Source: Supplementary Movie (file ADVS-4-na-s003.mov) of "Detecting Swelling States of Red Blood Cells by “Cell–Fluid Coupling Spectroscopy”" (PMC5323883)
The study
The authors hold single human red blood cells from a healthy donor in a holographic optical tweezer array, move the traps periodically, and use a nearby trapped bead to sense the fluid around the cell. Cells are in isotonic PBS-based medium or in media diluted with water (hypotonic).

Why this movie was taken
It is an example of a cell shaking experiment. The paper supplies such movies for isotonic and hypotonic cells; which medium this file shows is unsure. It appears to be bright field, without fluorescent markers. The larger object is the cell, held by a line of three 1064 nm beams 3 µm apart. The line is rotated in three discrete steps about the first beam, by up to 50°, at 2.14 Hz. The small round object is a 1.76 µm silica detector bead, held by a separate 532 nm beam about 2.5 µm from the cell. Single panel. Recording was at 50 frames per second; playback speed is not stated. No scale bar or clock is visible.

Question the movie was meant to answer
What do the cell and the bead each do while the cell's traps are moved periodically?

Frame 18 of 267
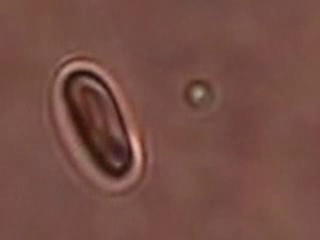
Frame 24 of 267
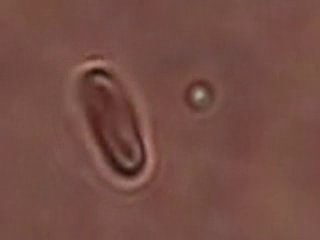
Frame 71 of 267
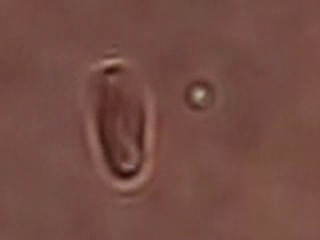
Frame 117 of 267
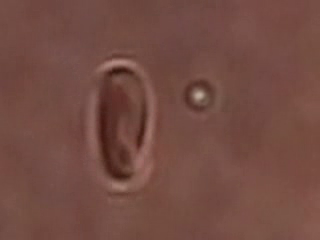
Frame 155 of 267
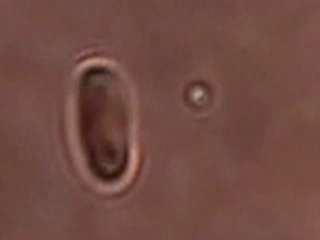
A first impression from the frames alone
The tipped-away hold gains a persistent flank dip and a paler interior over repeated cycles. Seen: at frame 18 the tipped-away cell is dark with only a slight dip, and by frame 23 its bead-facing flank is smooth. At a similar point in later holds (frames 183, 206, 251) the interior is paler and the flank stays indented near the pivot end. The leaning hold does not change comparably. The dip is also seen during the second outward step itself (frames 16, 39). In the first cycle it disappears as the cell settles; later it lasts through the hold, as if recapture no longer completes. Frame 229, sampled at nearly the same phase as frame 206, looks darker with a weaker band, so the change may fluctuate rather than simply plateau. Inference: the non-reciprocal drive (two steps out, one back) may ratchet the disc's roll about its long axis, or the spectrin-backed membrane may recover more slowly under repeated load or laser warming. A simple roll or depth drift would look similar.

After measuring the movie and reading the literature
Shaken red cell's resting view drifts over cycles
In one of two laser-held red blood cells, the view of the cell at rest in its tipped-away position became paler and slightly dented over eleven shakes; the change is one-sided and also appears weakly in the other positions, so a slow turn of the whole cell is more likely than a tired membrane, but this was not tested.

Not tested, and not testable here: cause. One bright-field plane cannot tell a turned cell from a reshaped one, and there is no rest, reversed-order or stationary control. The effect was seen in one of two cells.

A red blood cell held edge-on by three laser traps is stepped through leaning, upright and tipped-away poses. The first reader saw that the tipped-away pose first settles dark and smooth, but later stays pale with a small dent facing the bead. The pixels bear this out over 11 holds. The interior rises from 32 grey levels below background to 17 below by cycle 7, then sits near 21, while frames within a hold scatter by about 1. The dent grows from 0.2 to 1.5 pixels and then stays near 0.8-0.95; at about one pixel it is below optical resolution and may be an edge effect. In cycles 6-7 the cell hardly darkens after the step, where in cycle 1 it darkened by 11 levels, although the trend over all cycles is not significant. Later holds resemble the cell in transit in cycle 1.

The change is one-sided. The bead-side interior brightens and stays bright; the far side brightens and largely returns. It is also not confined to one pose: the difference between the sides rises, and the bead-side halo fades, in 3 of 3 poses. A turn of the whole cell would do this; plain defocus would not be one-sided, and a local membrane defect need not show in every pose. The bead is steady. I put whole-cell reorientation at about 60%.

Several results count against certainty. Cycle-to-cycle steps do not correlate between poses. Brightness in the tipped pose follows the upright pose but not the leaning one, and blurred background texture drifts in step. The dent grows only in the tipped pose. The bead-side change does not reverse, so I withdraw reversal as evidence against membrane fatigue; that rival stands at about 15%. Published fatigue needed 180-450 stronger cycles, but shaking before frame 1 is possible.

The second movie, another cell, shows no significant change in tipped brightness, dent or side difference, though one upright measure drifts.

The source paper does not mention or plot this in its text, Figures 1-4 or Figures S1-S3. The nearest opened paper simulates how a third beam tilts a trapped cell. What is left is one observed cell whose settled view drifts within seconds: a real but probably ordinary trap effect, and a reason to check orientation before reading cell mechanics from such recordings.

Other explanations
(a) Membrane memory, slower recovery or lasting local shape change: about 15%. For: within-hold settling is weaker later; the bead-side change and dip persist as a plateau; the dip is specific to the tipped pose. Against: 3 of 3 poses drift; settling trend not significant (p=0.096). Published fatigue used 180-450 cycles of larger stretch (PMC5909407), and recovery slowed with 5-300 s of sustained load (PMC5324053), against 11 cycles here; earlier shaking cannot be excluded because recordings lasted about 2 min. My earlier argument that the effect reverses is weak: the bead-side part does not reverse.
(b) Drive-induced ratchet of roll: about 10%. For: near-monotonic left-right difference. Against: plateau (no significant trend in cycles 7-11), not seen in the other cell, no reversed-order control.
(c) Focus, illumination or passing out-of-focus object: about 12%. For: background texture changes in step; in the second movie background texture also correlates with the upright left-right difference (rho -0.78, p=0.004). Against: bead steady; plain defocus should not be one-sided; far-side halo does not fall.
(d) Laser heating or damage: about 3%. Authors saw no visible damage at 3-5 times the power over minutes. Untested here.

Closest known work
Nearest: PMC10368044 (opened, passages): simulated red cell in three beams, whose tilt depends on beam position. Same: multi-beam hold and tilt. Differs: simulation, other geometry, no shaking. Left as new: a cycle-to-cycle drift of the settled appearance in 1 shaken cell.
PMC9867239 (opened, passages): ray-optics model, edge-on cell, weak axial hold, weight-dependent equilibrium; static and rigid.
PMC13671685 (opened, passages): single-beam simulation; shape affects axial and orientational confinement.
PMC5909407 (opened, passages): cyclic electrodeformation; slower response and residual deformation after 180-450 cycles.
PMC5324053 (opened, passages): recovery time rises with load duration.
PMC9284186 (abstract only): repeated slit passage ages red cells.
In the searches made I found no report of this drift; the search covers titles and abstracts only.

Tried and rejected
Hull-based flank measure: unstable, jumps of 15-20 px; replaced. First bead window missed the bead; corrected. Illumination: background falls about 5%, too little. Whole-pixel background shift: none. Change of tipped angle or centre: none in 10 of 11 holds; hold 8 is a segmentation failure. Pose-to-pose differenced correlation: none. Reversal as an argument against fatigue: withdrawn, since the bead side does not reverse. The second movie's far-side interior drift (p=0.016) is one of many tests, uncorrected.

